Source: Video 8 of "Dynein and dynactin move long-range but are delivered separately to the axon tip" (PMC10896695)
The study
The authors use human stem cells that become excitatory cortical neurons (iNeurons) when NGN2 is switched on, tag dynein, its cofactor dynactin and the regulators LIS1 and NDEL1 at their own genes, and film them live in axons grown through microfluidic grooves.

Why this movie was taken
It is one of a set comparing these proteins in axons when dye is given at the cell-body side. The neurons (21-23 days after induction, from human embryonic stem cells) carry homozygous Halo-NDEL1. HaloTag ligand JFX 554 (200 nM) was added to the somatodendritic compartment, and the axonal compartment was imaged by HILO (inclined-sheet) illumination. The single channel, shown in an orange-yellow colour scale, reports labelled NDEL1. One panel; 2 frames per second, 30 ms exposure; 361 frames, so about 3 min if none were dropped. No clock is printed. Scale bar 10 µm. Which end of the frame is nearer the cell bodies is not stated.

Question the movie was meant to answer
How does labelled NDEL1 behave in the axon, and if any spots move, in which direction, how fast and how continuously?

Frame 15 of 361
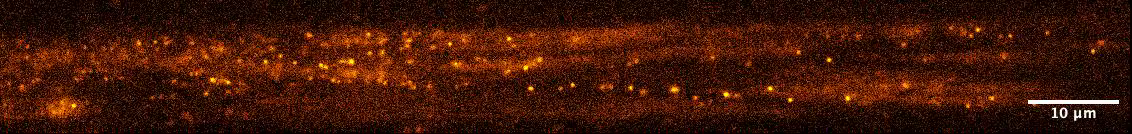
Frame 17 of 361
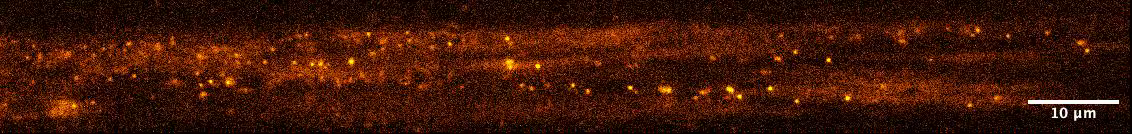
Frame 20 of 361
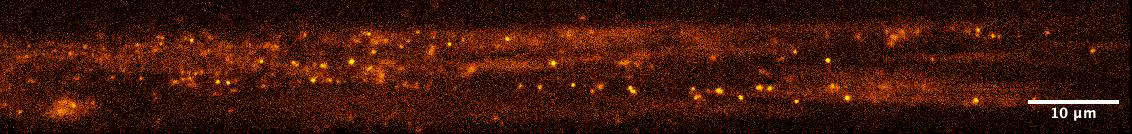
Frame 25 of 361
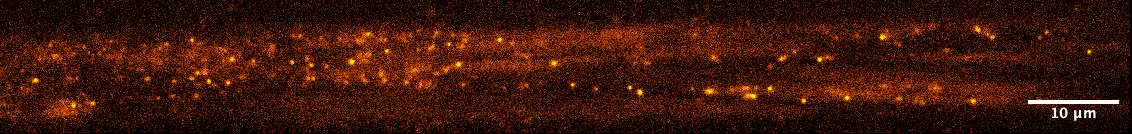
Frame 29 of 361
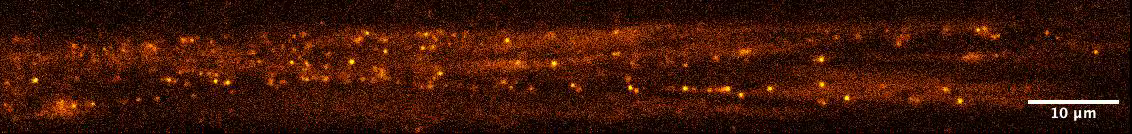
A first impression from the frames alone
NDEL1 stops repeatedly at one end of a hazy axon segment and seems to bounce within it. Frames: the early runner docks at the scale-bar-side end of this segment by frame 20 and holds for tens of seconds. Bright NDEL1 is later seen at nearly the same place and lane in frames 124, 227 and 299. Blurred or bright signals recur at the opposite end (for example frames 103, 247, 268 and 330) and in between. The notes treat these as unrelated docking, diffusion and opposite-run events; one compartment could explain all of them. Inference: the segment may be a varicosity, or an axon stretch with a constriction, microtubule end or stationary organelle at its end that traps arriving NDEL1 and confines the diffusing pool. Alternative: the axon simply leaves the focal sheet there.

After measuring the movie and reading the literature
NDEL1 end-trap in axon not supported
The apparent repeated stopping of NDEL1 at one end of a hazy axon stretch comes from one spot that stayed there for over a hundred frames and one later wandering spot; of three spots followed into the stretch, one stopped near that end, one stopped mid-stretch and one passed through.

A hazy stretch about 12 µm long in this Halo-NDEL1 movie was proposed to be one compartment that stops NDEL1 at its scale-bar-side end and confines the diffusing pool. One part cannot be tested here: at 2 frames per second the fast particles cannot be linked, and simulation shows that open and closed tubes both give nearly flat profiles inside. Whether the pool is confined therefore stays open.

Trapping at the end can be examined. Three bright rightward spots were followed into the stretch. One stops at x 554 around frame 20 and stays, fixed to within tens of nanometres, until about frame 130. One stops in the middle, at x 497, for about 55 frames. One pauses briefly, moves past the docked spot at frames 118-119 and leaves beyond the end. So one of three was held near the proposed trap.

Most listed return visits dissolve. Frame 124 shows the same spot still docked, fading in two steps; frame 227 is a one-frame smear; frame 103, at the other end, is the passing spot in transit. Only frames 279-326 add an event, and that spot wanders, lies slightly to the side and walks back leftward before settling 2 µm away.

Brief localisations are as dense outside as inside (p=0.68); a twofold pile-up at the ends would have been seen 91% of the time, a 1.5-fold one only 38%. Across the bundle, 56 stopping sites show no preference for places where haze changes, and neither do 30 sites in the retrograde NDEL1 movie or 13 in the LIS1 movie.

Some measurements lean the other way. A dim fixed spot sits at x 587, where the passing spot also slowed. The haze kept 0.95 of its brightness while the flanks kept 0.61-0.68, although two other hazes kept 0.91-0.93. If only two docks exist in this lane, their closeness has a 7% chance. A weak local docking zone therefore remains possible.

The haze probably marks where the axon lies best in the light sheet, since the passing spot dims where the haze ends; without a z-stack this is inference.

The paper's Fig. 5A appears to plot this dock, and Fig. 4A shows many stationary NDEL1 lines. Mixed passing and pausing at fixed sites is known for vesicles in C. elegans, called from many more events. A trap is not supported; nothing new is established.

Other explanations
(a) Varicosity or constriction that traps arrivals and confines the pool: about 6%. For: dock plus local wandering at one end; haze persistence inside. Against: 1 of 3 arrivals passes, 1 of 3 stops mid-stretch; transients equally dense outside, so a pool confined to this stretch is not the only one in the lane. Confinement itself untested.
(b) A small local docking site or sites at x 554-587 (microtubule end, stationary organelle) without confinement: about 14%. For: dock at 554, dim stop at 587, late wandering at 545-565, slowing at 578-584. Against: one bright arrival docks there out of three; runner (3) did not stop at 554; no marker. A simulated sticky site gave a 1.65-fold local excess (arbitrary parameters), a size my transient test could miss.
(c) Overlapping axons in the lane: compatible with the main reading; the 4 px offset of the late event hints at it, unresolved.
(d) Hot pixels, drift, repeated frames: excluded for the 554 and 497 docks, which arrive by motion. Not excluded for the dim 587 spot, present from frame 1.

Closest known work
Nearest opened: PMC10896695 (source): same data; plots this dock and many stationary NDEL1 lines, quantifies pauses; does not map dock positions. PMC7873188 (opened in passages): synaptic vesicle precursors in C. elegans both traverse and pause at the same place; sites were accepted only with at least 10 traversing and 5 pausing vesicles. Same: mixed passing and stopping. Different: cargo, organism, and here only 3 arrivals. PMC9025594 (opened in passages): NDEL1 in mitochondrial retrograde transport, no single-molecule docking. PMC4893161 seen as a search result only. Left as new: nothing established.

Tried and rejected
Drift and duplicates: none. Repeat visits at 124 and 227: rejected. Haze-gradient enrichment of docks: none in 3 movies. Density test for confinement: found uninformative by simulation, so I withdrew it as evidence against confinement and keep it only against a strong end trap. Haze decay: came out partly against me. Line search for further runners: shuffled controls reached 7 hits, so n=7 candidates were ignored, and n=8-9 candidates were not followed up; the three arrivals were confirmed on kymographs but more dim runners may exist. Automatic maxima jumped in some frames and were re-localised with hand-set windows.

